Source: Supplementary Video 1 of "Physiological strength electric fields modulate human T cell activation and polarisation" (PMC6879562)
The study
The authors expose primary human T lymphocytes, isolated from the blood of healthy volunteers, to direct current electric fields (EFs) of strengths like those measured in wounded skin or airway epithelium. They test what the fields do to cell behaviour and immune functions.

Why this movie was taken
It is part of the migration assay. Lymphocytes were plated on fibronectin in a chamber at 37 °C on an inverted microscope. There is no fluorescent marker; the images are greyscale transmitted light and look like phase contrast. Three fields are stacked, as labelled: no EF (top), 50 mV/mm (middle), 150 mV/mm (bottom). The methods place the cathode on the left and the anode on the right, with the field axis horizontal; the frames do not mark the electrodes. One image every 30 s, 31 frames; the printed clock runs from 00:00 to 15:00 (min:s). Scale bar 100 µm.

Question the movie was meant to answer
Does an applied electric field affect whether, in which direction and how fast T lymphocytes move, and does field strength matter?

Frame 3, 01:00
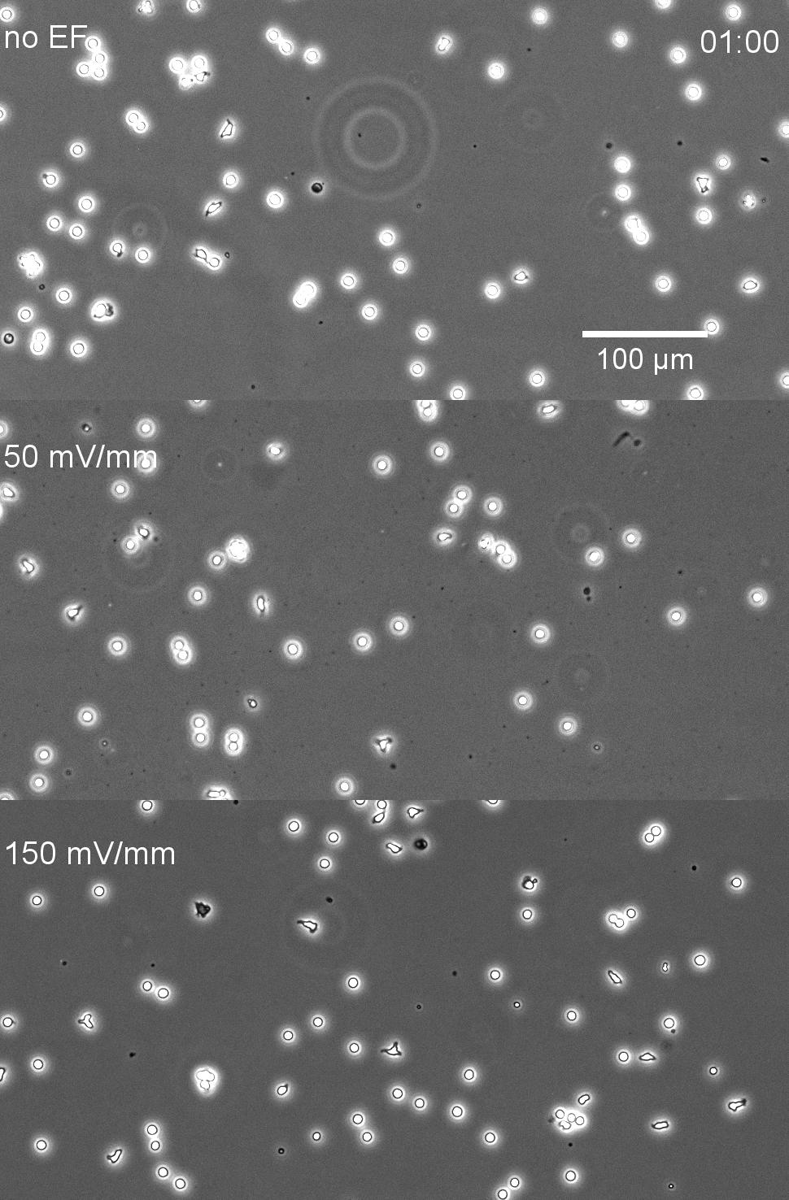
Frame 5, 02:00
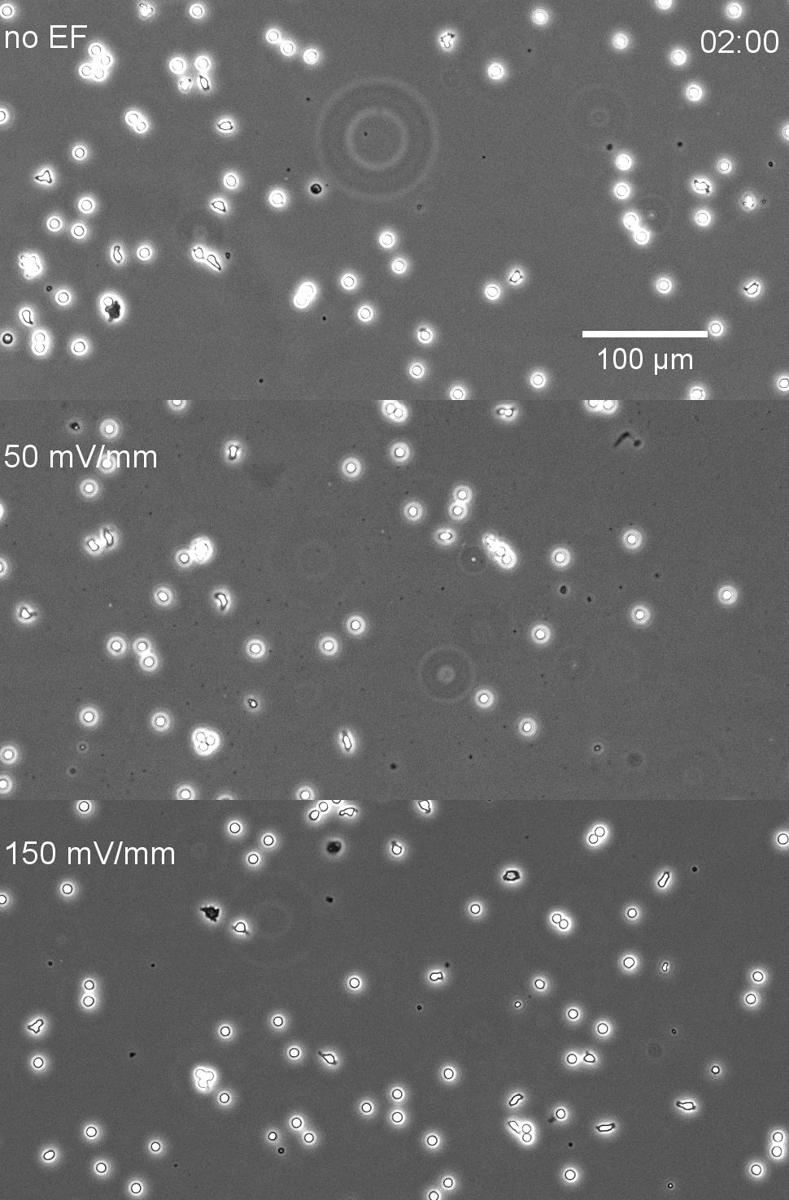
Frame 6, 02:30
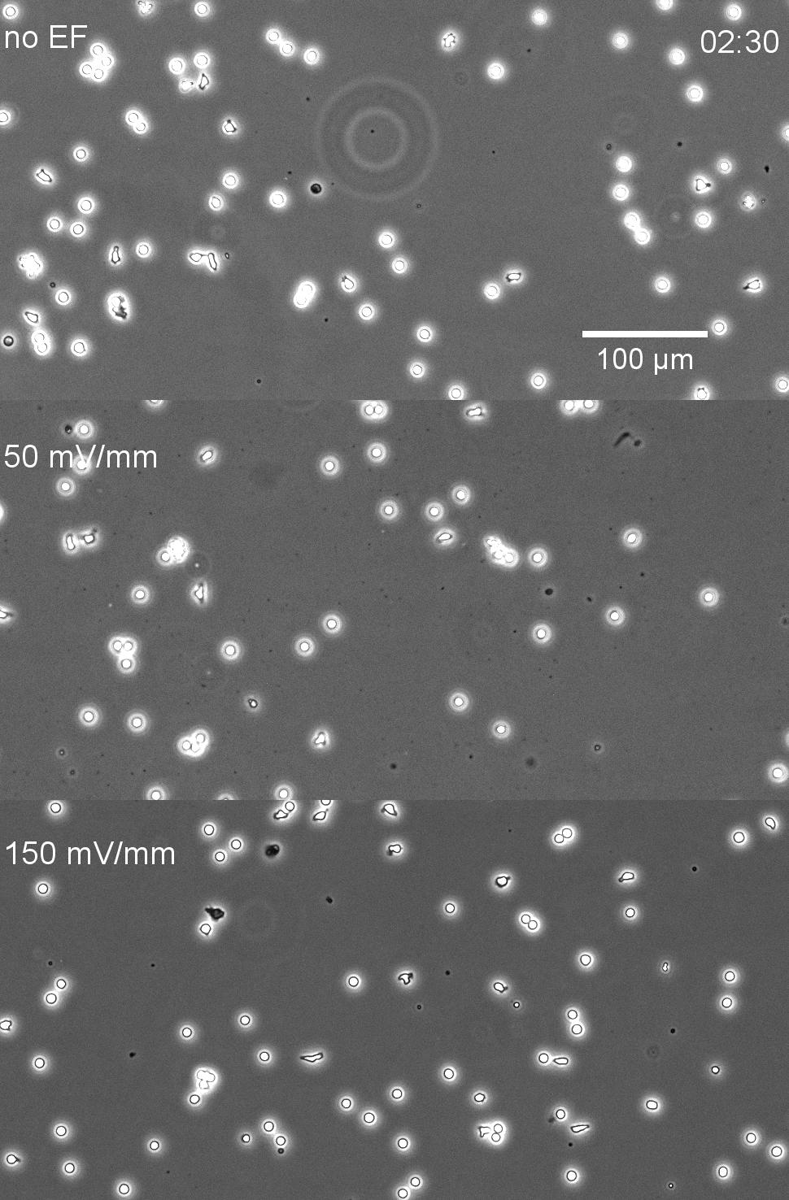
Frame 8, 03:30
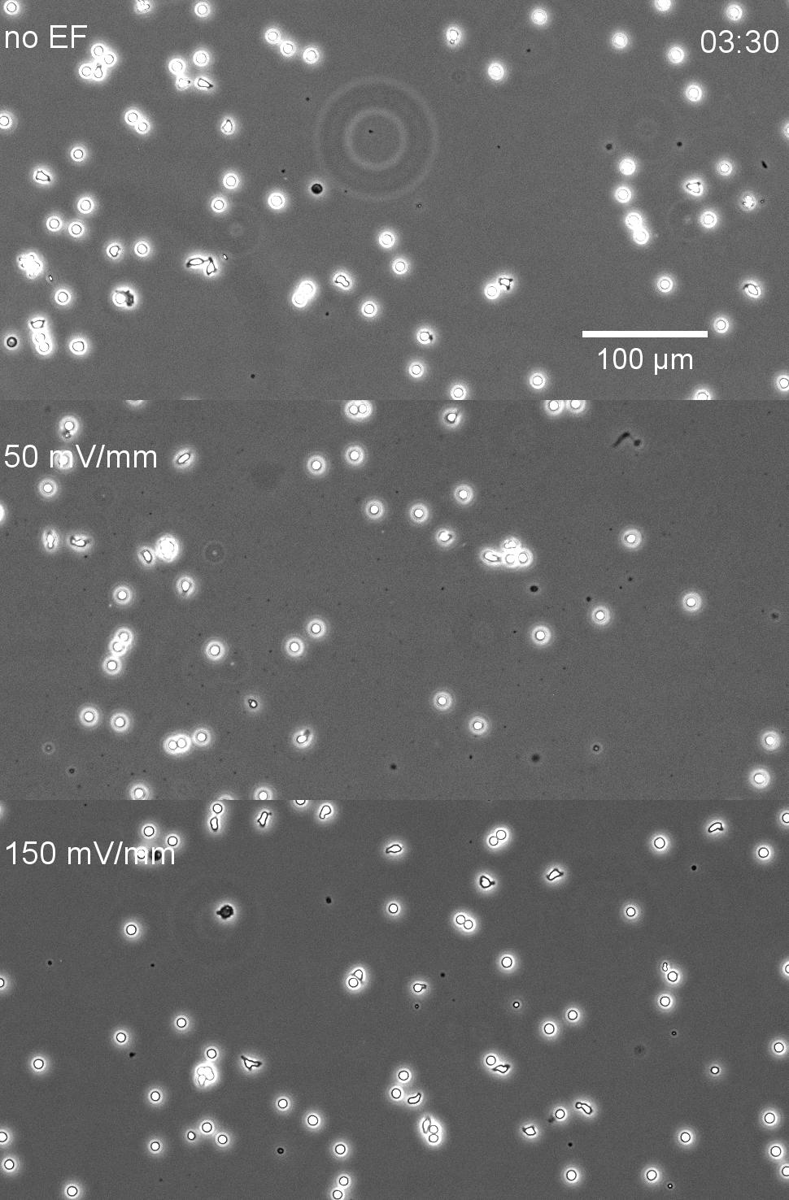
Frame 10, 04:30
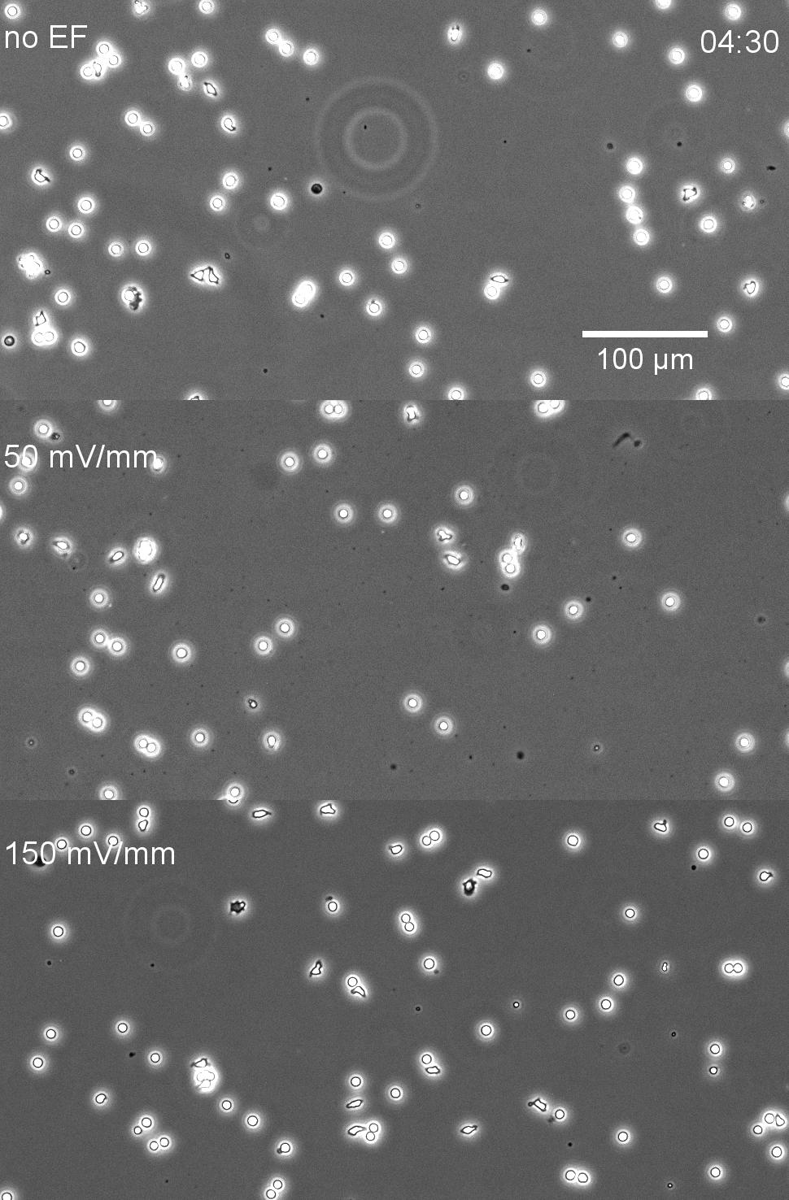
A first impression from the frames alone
Round T cells sometimes change shape during or just after touching another cell. Seen: a smooth round cell runs onto the large clump (frames 3-7), is irregular as it separates (frame 8), stays so for about 2-3 min, then rounds up again. Two cells that meet around frames 3-4 are both irregular by frames 5-7 and then separate. One member of a round trio becomes irregular after the trio loosens (around frame 11). A leading round cell becomes irregular at frames 25-26, just after its trailing partner reaches it. Counterexamples are also visible: several doublets, and a fixed cell struck by a pair, stay round. Established: T cells can polarise after cell contact through receptor, integrin or LFA-1/ICAM signalling. Inference: contact may be a local trigger of symmetry breaking, separate from the field. My notes treated shape changes as spontaneous and contacts as mechanical only. With few cases, coincidence remains a serious alternative.

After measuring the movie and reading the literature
No sign that contact reshapes T cells here
A few round T cells in this movie become irregular just after touching a neighbour, but counting all tracked cells in the three fields shows no overall excess of shape changes after contact (5 of 21 checked onsets), and in two of the four named cases cells were already changing shape before they touched.

The first reader proposed that T cells in the 50 mV/mm field turn from round to irregular because they touch another cell. The decisive tests, comparing cells matched for prior activity, blinded scoring, and blocking adhesion, were not run or cannot be run on this movie. What could be done was to check each case and count all tracked cells.

Of four named cases, one holds as described. A smooth cell that runs onto the large clump is round through frame 7 and elongated in frame 8, as it leaves. The late-pair change is real, but that cell had been irregular from about frame 11 to 20 and had rounded for only four frames. In the pair said to change after meeting at frames 3-4, both cells were irregular by frame 2, before touching. The trio member shows only slight bumps. One unlisted cell supports the idea best: it meets a neighbour in frame 22 and is irregular from frame 24.

For the count I segmented the bright core of each cell, linked cells, and inspected every automated onset. Of 26 accepted onsets, 5 followed a neighbour within about 17 µm in the last two minutes and 21 did not, although contacted cells supplied 1011 of 2395 cell-frames. The stratified ratio is 0.46, interval 0.09 to 1.19; at other distances it is 0.45 to 0.84, with an upper bound of 1.97 at 23 px. Fresh contacts give 2 onsets in 93, against 5.3 expected; a broader rule gives 6 in 155, against 11.2.

Some numbers point the other way. Single fields exceed a ratio of one at some distances. Uncurated no-EF counts are higher near neighbours, mostly one repeatedly bumping cell. At 50 mV/mm both first-ever onsets were in contacted cells. Adding the clump and late-pair cases by hand gives three where about half of one is expected, but these cases prompted the question. Contacted drifters may also be an inactive population, which would mask an effect.

Seen: shape changes occur with and without contact, with no overall excess after contact. Untested: what causes them. The likeliest reading is intermittent activity of a subset of cells, as described for T cells in collagen; uninfected T-T contacts elsewhere polarised the organising centre in only 12%. The paper's migration text, Figure 1 and supplement do not analyse shape or contact. The trigger idea is not supported in this one movie, and a rare responsive subset is not excluded.

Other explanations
1. Contact as a general trigger (the reader's idea). For: A, E and the 50 mV/mm first-ever onsets (2 of 2). Against: pooled 5 of 26 onsets in contacted cells although these supplied 1011 of 2395 round-cell frames; no total excess after fresh contact. About 0.06.
2. Contact or release triggers only some cells or partners, such as the large clump. For: A, E. Against: one case each; not testable here. About 0.10.
3. Active cells move differently from drifters and so collide more. For: B. Against: 61 of 80 fresh contacts were with a round partner. May explain B only; compatible with the best explanation.
4. Halo overlap or squeezing mistaken for shape change. Against: A, D and E last several frames. It explains some automated calls, removed by eye. About 0.02 for the main events.
5. Contacted cells are a less active population, masking an effect. For: 150 mV/mm has far fewer onsets than expected after contact (0/86, 6.5 expected at 21 px). Not excluded; the fresh-contact count removes long-lived doublets but not this bias.

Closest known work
PMC5068534 (passages read), nearest: LFA-1 cross-linking by beads polarises the MTOC in HIV-infected T cells; uninfected T-T contacts show 12% MTOC polarisation against 71% at virological synapses. Same: contact as possible polarity trigger in T cells. Differs: organelle position in fixed cells, not shape onset.
PMC2276041 (passages read): review; only 20-50% of peripheral CD4 T cells migrate spontaneously, the rest are temporarily active or spherical. Same: mixed, intermittent activity. Differs: 3-D collagen, no field.
PMC7010256 (passages read): 10-38% of CLL cells polarise spontaneously. Same: spontaneous shape change in part of a lymphocyte population. Differs: leukaemic B cells.
PMC6143661 (opening only): LFA-1/ICAM-1 T-cell aggregates in tumours; no onset data in the opening.
Left as new: nothing established; only a null count in one movie.

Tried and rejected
Blob detection and round-template correlation failed on doublets and in the overexposed no-EF field; a single ridge threshold missed many cells outside 150 mV/mm; a slower version returned nothing. Replaced by multi-threshold core segmentation. Linking with one modal drift broke at 150 mV/mm; replaced by several motion hypotheses. False onsets (slightly oval cores, overlapping dark cell) removed by eye, unblinded; uncurated counts are reported too. The large clump's positions were entered by hand. Event A falls outside a 2-min window counted from contact start, so fresh-contact counts miss it; the strict count also misses D. In the a check first-ever test the zero expectation at 50 mV/mm arises because no isolated first-ever onset exists there, so its P value of 0 is not meaningful. Steps at 50 mV/mm are uneven in early frames, so links there are less safe.

